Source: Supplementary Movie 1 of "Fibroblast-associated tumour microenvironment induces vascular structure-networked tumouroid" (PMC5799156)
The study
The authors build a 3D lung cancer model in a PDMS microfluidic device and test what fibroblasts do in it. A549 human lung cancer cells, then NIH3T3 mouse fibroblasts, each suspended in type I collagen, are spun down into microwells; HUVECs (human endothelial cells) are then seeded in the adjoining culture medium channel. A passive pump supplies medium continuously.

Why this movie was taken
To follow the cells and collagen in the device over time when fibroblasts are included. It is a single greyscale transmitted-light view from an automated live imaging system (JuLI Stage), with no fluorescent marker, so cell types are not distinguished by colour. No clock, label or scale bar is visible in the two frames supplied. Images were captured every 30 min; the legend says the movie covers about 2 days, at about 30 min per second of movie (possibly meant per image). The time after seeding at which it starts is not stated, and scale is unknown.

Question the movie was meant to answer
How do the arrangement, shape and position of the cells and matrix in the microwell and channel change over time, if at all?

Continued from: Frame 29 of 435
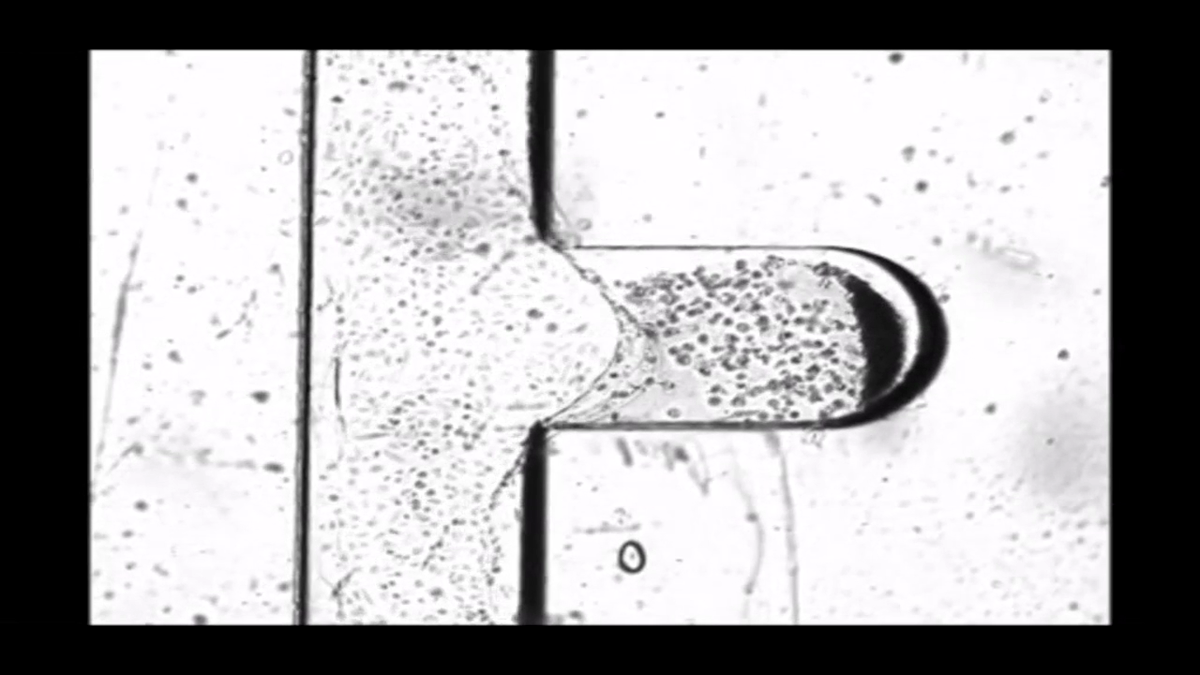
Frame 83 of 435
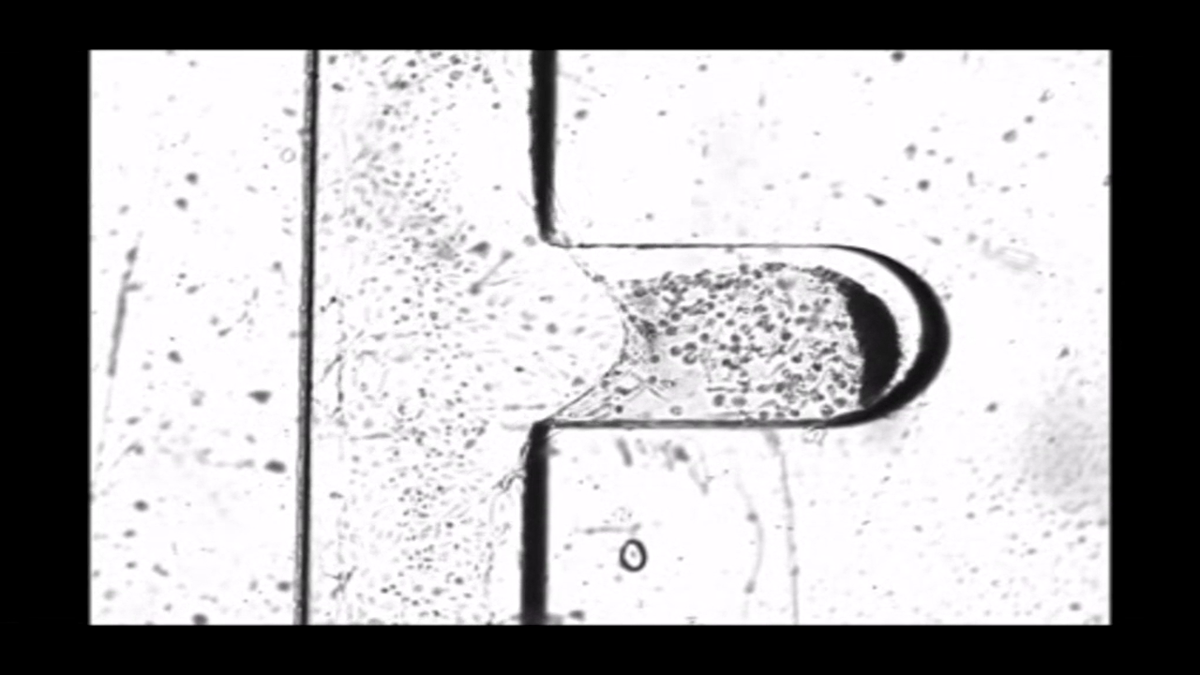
The tumour–stroma gel is starting to contract slowly, as cells embedded in the collagen spread. The dark crescent shifts slightly toward the mouth together with the neighbouring cells, widening the gap behind it, and the cell-filled region draws away from one side wall with a smoother edge. This coupled movement favours a gel edge or pellet over the trapped air pocket I suggested earlier. Near the crescent and the opposite wall, many rounded cells are now elongated or branched, probably fibroblasts extending processes and pulling on collagen, although A549 cells can also spread. Most other cells in the well remain round, and the boundary stays held at the mouth corners, so these anchors probably direct shortening toward the mouth.

In the channel, HUVECs near the mouth become more elongated, while those upstream or downstream beside one corner become sparse; brighter illumination may hide some. The strand at the other corner bunches up against the wall, consistent with recoil or traction.

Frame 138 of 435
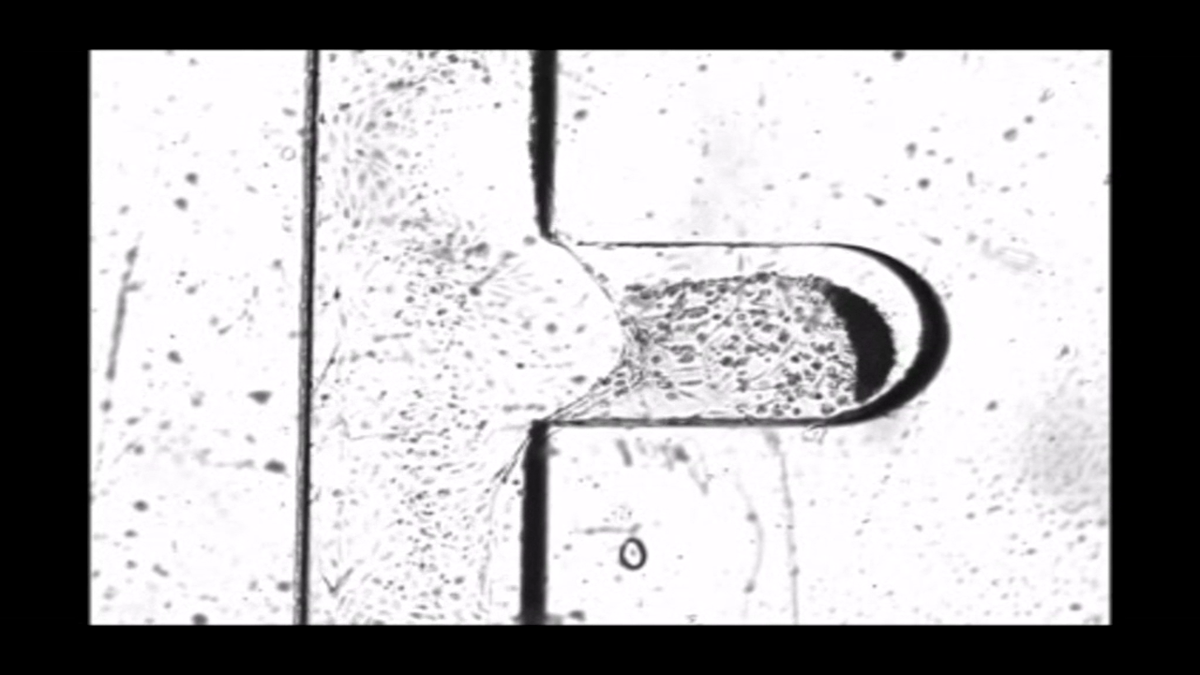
The fibroblast–tumour gel is now visibly contracting, slowly at first and more clearly toward the end of the interval. The crescent advances toward the mouth and the cell-filled region pulls further from one side wall, while the boundary's apex and both corner attachments barely move. The gel is therefore shortening toward its fixed end.

Many more cells are spindle-shaped, including in the once cell-poor collagen near one corner. Toward the mouth, many lie along the well's long axis or fan toward the anchored boundary. Probably fibroblasts pull through integrins and actomyosin, and collagen held at the mouth but freer elsewhere carries tension along that axis, which aligns cells and fibres in turn. This spread weakens my idea that traction would start only near the mouth. Cells still rounded may be mostly A549, but labels are lacking.

At that same corner, the bunched strand has straightened along the channel wall, consistent with growing tension. In the channel, some HUVECs upstream or downstream of the mouth form a more closely packed, elongated patch.

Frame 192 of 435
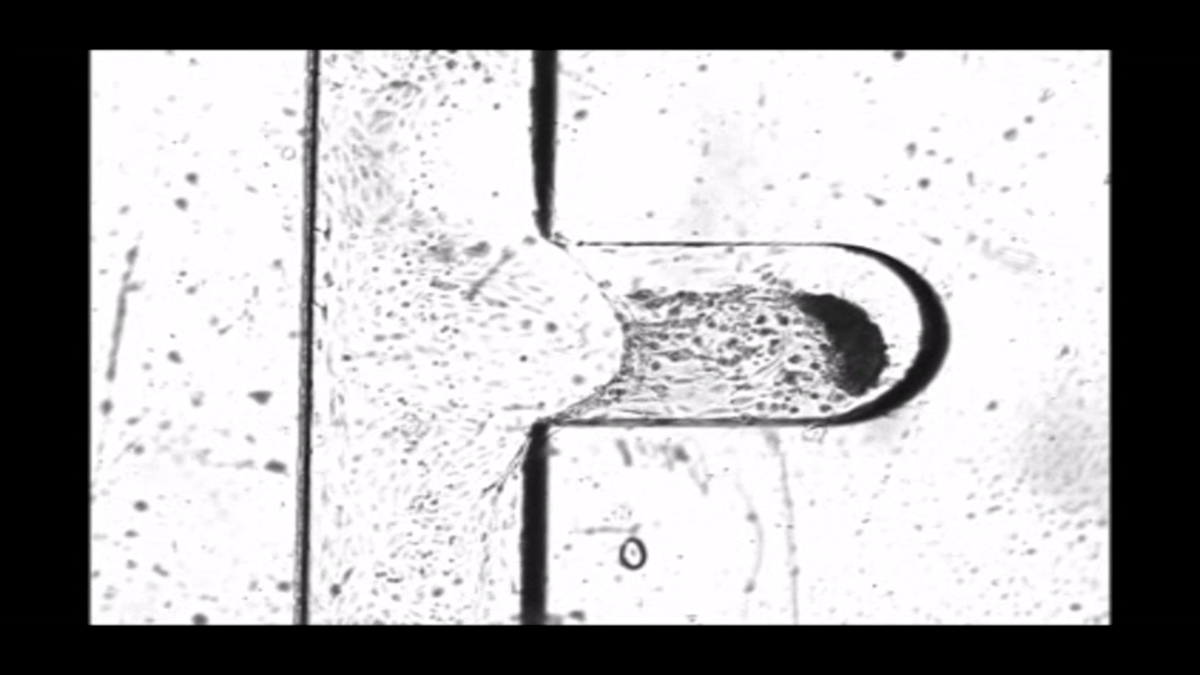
The tumour-fibroblast gel keeps contracting and separates from the far end of the well, and only afterwards does its end collapse. The gel's free side and the crescent's nearby end creep inward throughout, while a hairline gap under the crescent's other tip widens. About a third of the way through, a clear band already runs along the whole crescent, with only short, fine processes still projecting toward the wall. Toward the end, the crescent shortens into a thicker, bean-shaped body with a ragged inner edge that merges with neighbouring cells. This looks like cells and collagen compacting or folding once their hold has gone, and makes trapped air unlikely; the body may become the late compact mass.

The mouth remains the main anchor. The boundary's apex barely moves, but its curve grows blunter, and spindle cells and fibres behind it line up more clearly along the well. Fibroblast tension is probably concentrating along this axis as the other attachments fail. Some spindle cells lie outside the retreating gel, probably left behind or migrating out.

In the channel, many HUVECs look longer and flatter, though coverage beside one corner still cannot be judged.

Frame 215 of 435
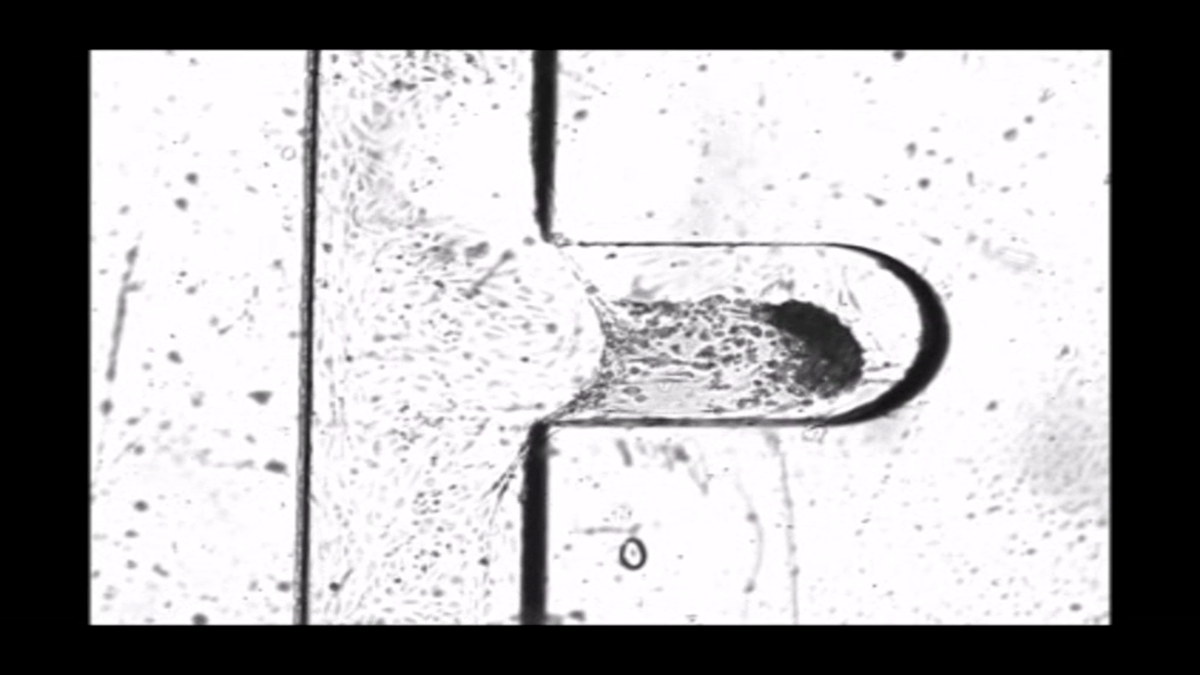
The tumour–fibroblast gel now moves toward the channel as a unit, probably because it no longer has a strong hold at the far end of the well. Both ends travel the same way: the dark crescent advances, and the mouth boundary, which had stayed nearly fixed, retreats toward the channel. Motion is slight at first and then quickens. The crescent gains only a little on the boundary, so most of the movement is translation, with some shortening.

Both corner attachments hold while the bow between them flattens. Aligned cells and collagen along it probably contract like a cable, straightening toward the line between the corners and towing the gel.

Thin processes or fibres still trail from the crescent toward the end wall, so weak tethers may remain. Isolated spindle cells lie behind it, left behind or migrating. On the gel's withdrawing flank, a pale, spread body stays in place as the tissue slides past, probably cells or matrix stuck to the device. The crescent's inner side grades into crowded cells, further supporting a cellular body. HUVECs facing the mouth appear more numerous and elongated, though focus may contribute.

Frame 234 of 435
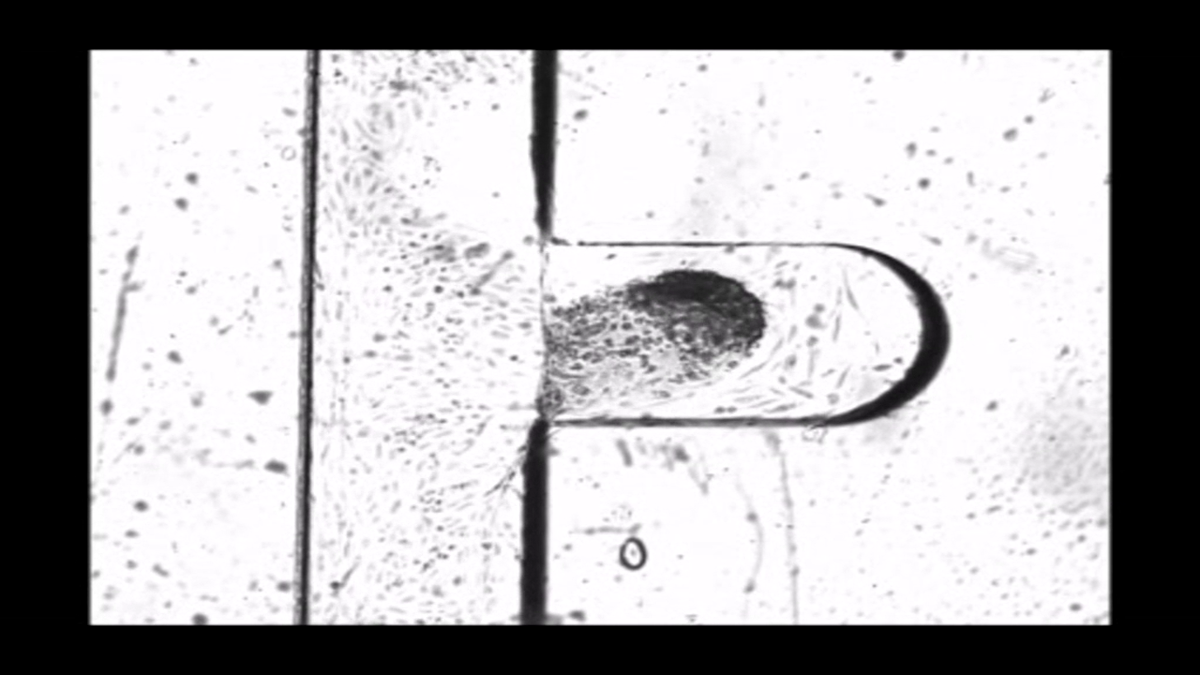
The tumour–fibroblast gel shifts from being carried toward the channel to compacting in place. At first the dark body and mouth boundary advance together; once the boundary reaches a nearly straight line between its corners, the dark body keeps coming and the gel clearly shortens. A contractile edge held at two points has little inward pull left when straight, so fibroblast traction within the gel probably drives this later phase.

The gel also peels off the side wall it had still been touching, and the dark body swings toward the opposite wall. Losing that one-sided hold probably let uneven contraction bend the tissue. The trailing tethers are no longer evident, so they have probably released.

The dark body broadens into a granular dome continuous with crowded cells, strongly supporting a cellular mass. Many spindle cells remain in the vacated space, probably fibroblasts that gripped the device surface more firmly than the retreating collagen. The HUVEC layer shows no comparable rearrangement.

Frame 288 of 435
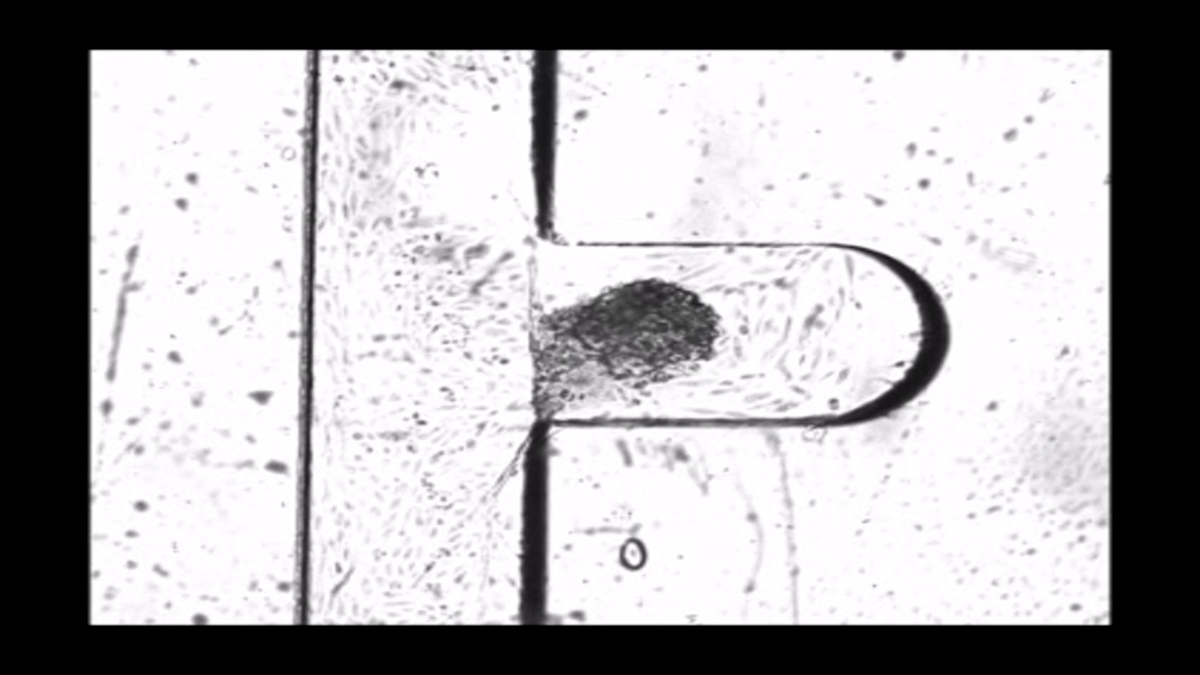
The tumour–fibroblast gel keeps compacting, but its free end moves in bursts rather than simply slowing. It advances toward the mouth quickly at first, nearly stands still for a few images in the middle of the interval, then advances again. During the pause the dark dome swings back toward the well's midline and its dense part grows, so contraction was probably spent on turning and packing the tissue rather than running out. The loose, cell-spotted region near one mouth corner draws in: its cells crowd together, its outer edge turns ragged, and the dark dome merges with it into a more uniform, cobbled mass. That resembles the state in frames 1–8, which supports reading them as a late preview.

The mouth boundary also shifts slightly further toward the channel, so my idea that its pull ended once it was straight was too simple; cells or matrix on the channel side may be pulling too. The strand running from that same corner looks straighter and more gathered, which fits tension there.

As the mass retreats it uncovers more spindle cells in the vacated well, many long and locally aligned, although their number in the deepest part does not clearly rise. Probably fibroblasts are spreading and migrating there, though HUVECs could have entered. Channel HUVECs look more elongated in places, but focus may contribute.

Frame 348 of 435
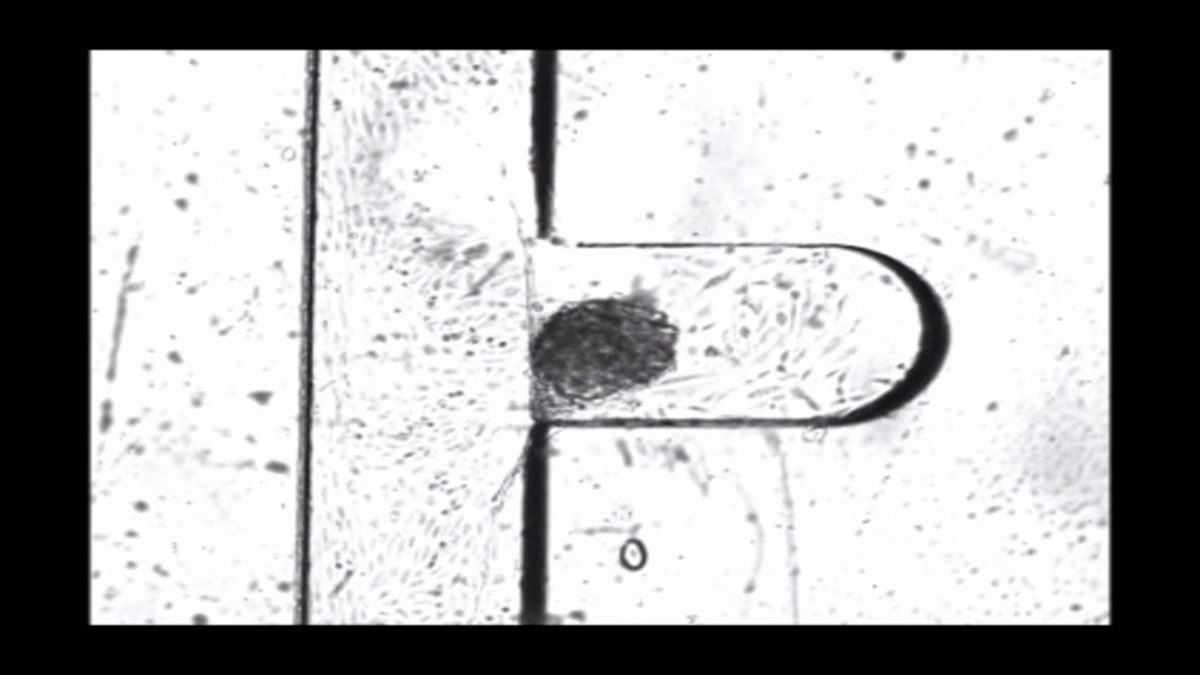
The tumour–fibroblast tissue rounds up into a compact body against the mouth boundary, drawn toward the corner where the strand attaches. The loose region at that corner shrinks to a thin remnant, mostly in the first half, while the dense dome keeps nearly its own length but slides into that space and away from the opposite side wall. Probably the softer, less packed collagen takes up most of the shortening, with fibroblast traction and A549 cohesion smoothing the mass. Its free end advances fairly steadily, by about a tenth of the well's length, so contraction is not yet tailing off.

At the other corner, the boundary now curves past the mouth into the channel as a thin strand. Its hold there may have slipped, or cells and matrix along the channel may be pulling on it.

Spindle cells persist in the vacated well, some with changed positions, alongside a few rounder cells that could be dividing or poorly attached. The pale body the gel slid past earlier re-emerges from behind the dome in its old place. It is therefore probably the lobe of the opening frames, stuck to the device rather than newly budded from the mass. The HUVECs remain attached, without clear large-scale change.

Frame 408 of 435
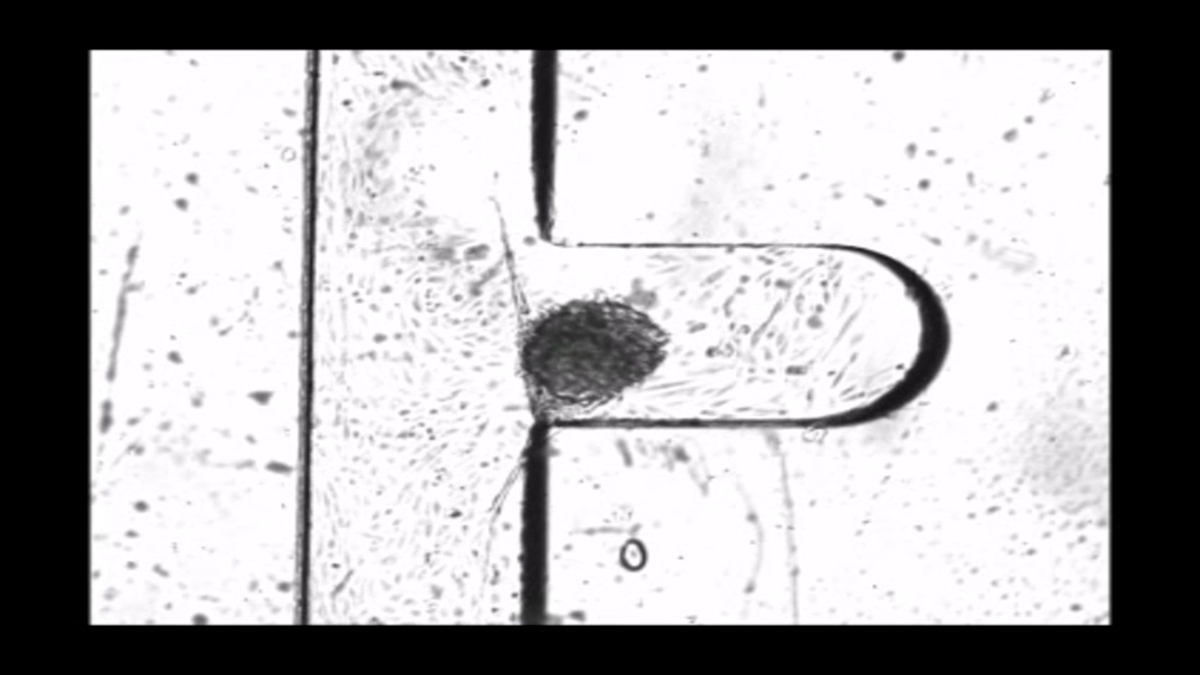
The compact tumour–fibroblast body is now being pulled bodily into the channel mouth rather than shrinking much further. Its channel-facing and free sides both move a small distance toward the channel, the free side slightly more, so its length falls by only a few per cent; most of this comes early in the interval, and then it barely moves at all. Its free end tapers, perhaps because surface cells and fibres remain under tension.

The boundary strand swings clear of the mouth corner farther from the mass and runs straight to a point in the channel. This supports my guess that its hold there slipped: the collagen and cells in the strand are probably anchored on the channel surface instead, and their tension could draw the mass outward. On its way the strand comes to lie against a short oblique structure that has stayed fixed in the channel, which may hold it or merely be crossed by it. The other corner still holds, through a cell-filled wedge.

The small lobe stays put as the mass edges away, so it is probably attached to the device more than to the mass. In the vacated well, spindle cells keep changing position and shape, and many lie locally aligned, consistent with migration. HUVECs still cover much of the channel, without clear large-scale change.

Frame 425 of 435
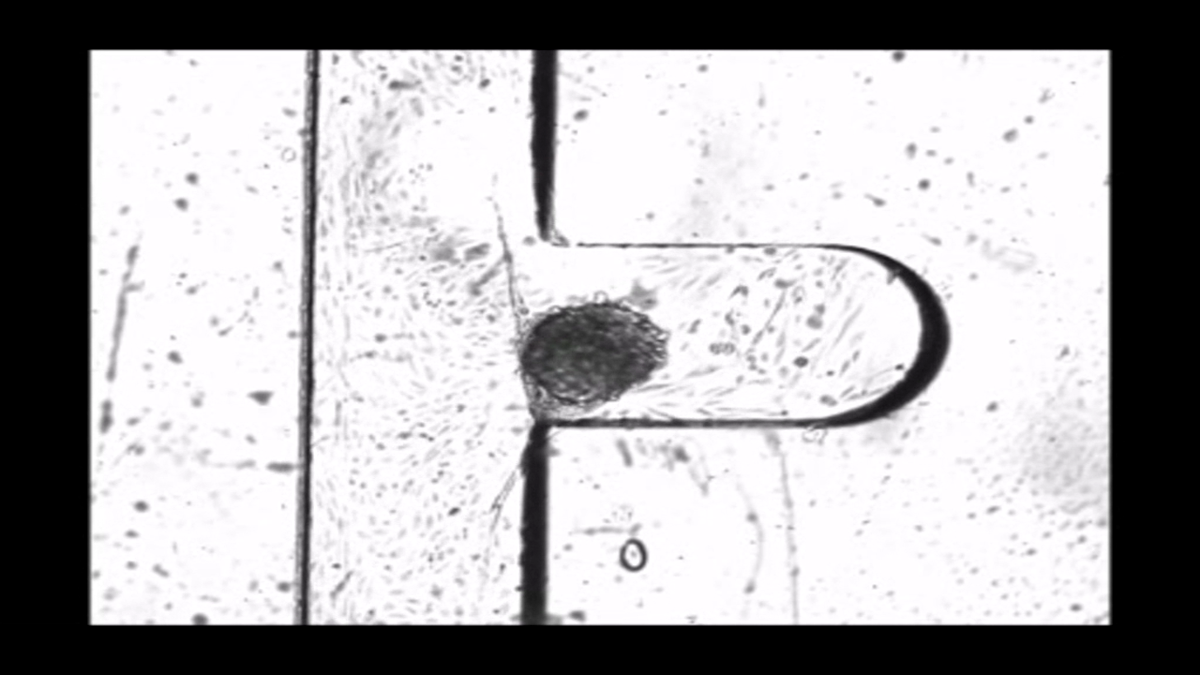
The tumour–fibroblast body has nearly stopped moving and is rounding up: it neither shrinks nor shifts measurably, but the tapered free end I noted becomes blunter. Inward traction is probably now close to balance with the resistance of packed cells and collagen, while cohesion and cortical tension smooth the surface. The taper was therefore passing and is weak evidence for lasting tension there. Small rounded bumps on the flank near the lobe become more distinct, probably surface cells rounding or loosening, though focus may contribute. The channel strand and the cell-filled wedge at the near corner keep their places, so the anchors still hold.

The loose cells in the vacated well stay active. One short, dark, elongated body or touching pair compacts gradually into a round cell, consistent with rounding for division or detachment; no split is seen. Other spindle cells shift or change shape. A small cluster at the far mouth corner shows more clearly, but similar bodies were there in earlier images, and the area is nearly overexposed, so it does not show cells arriving. The HUVEC layer remains broadly unchanged.

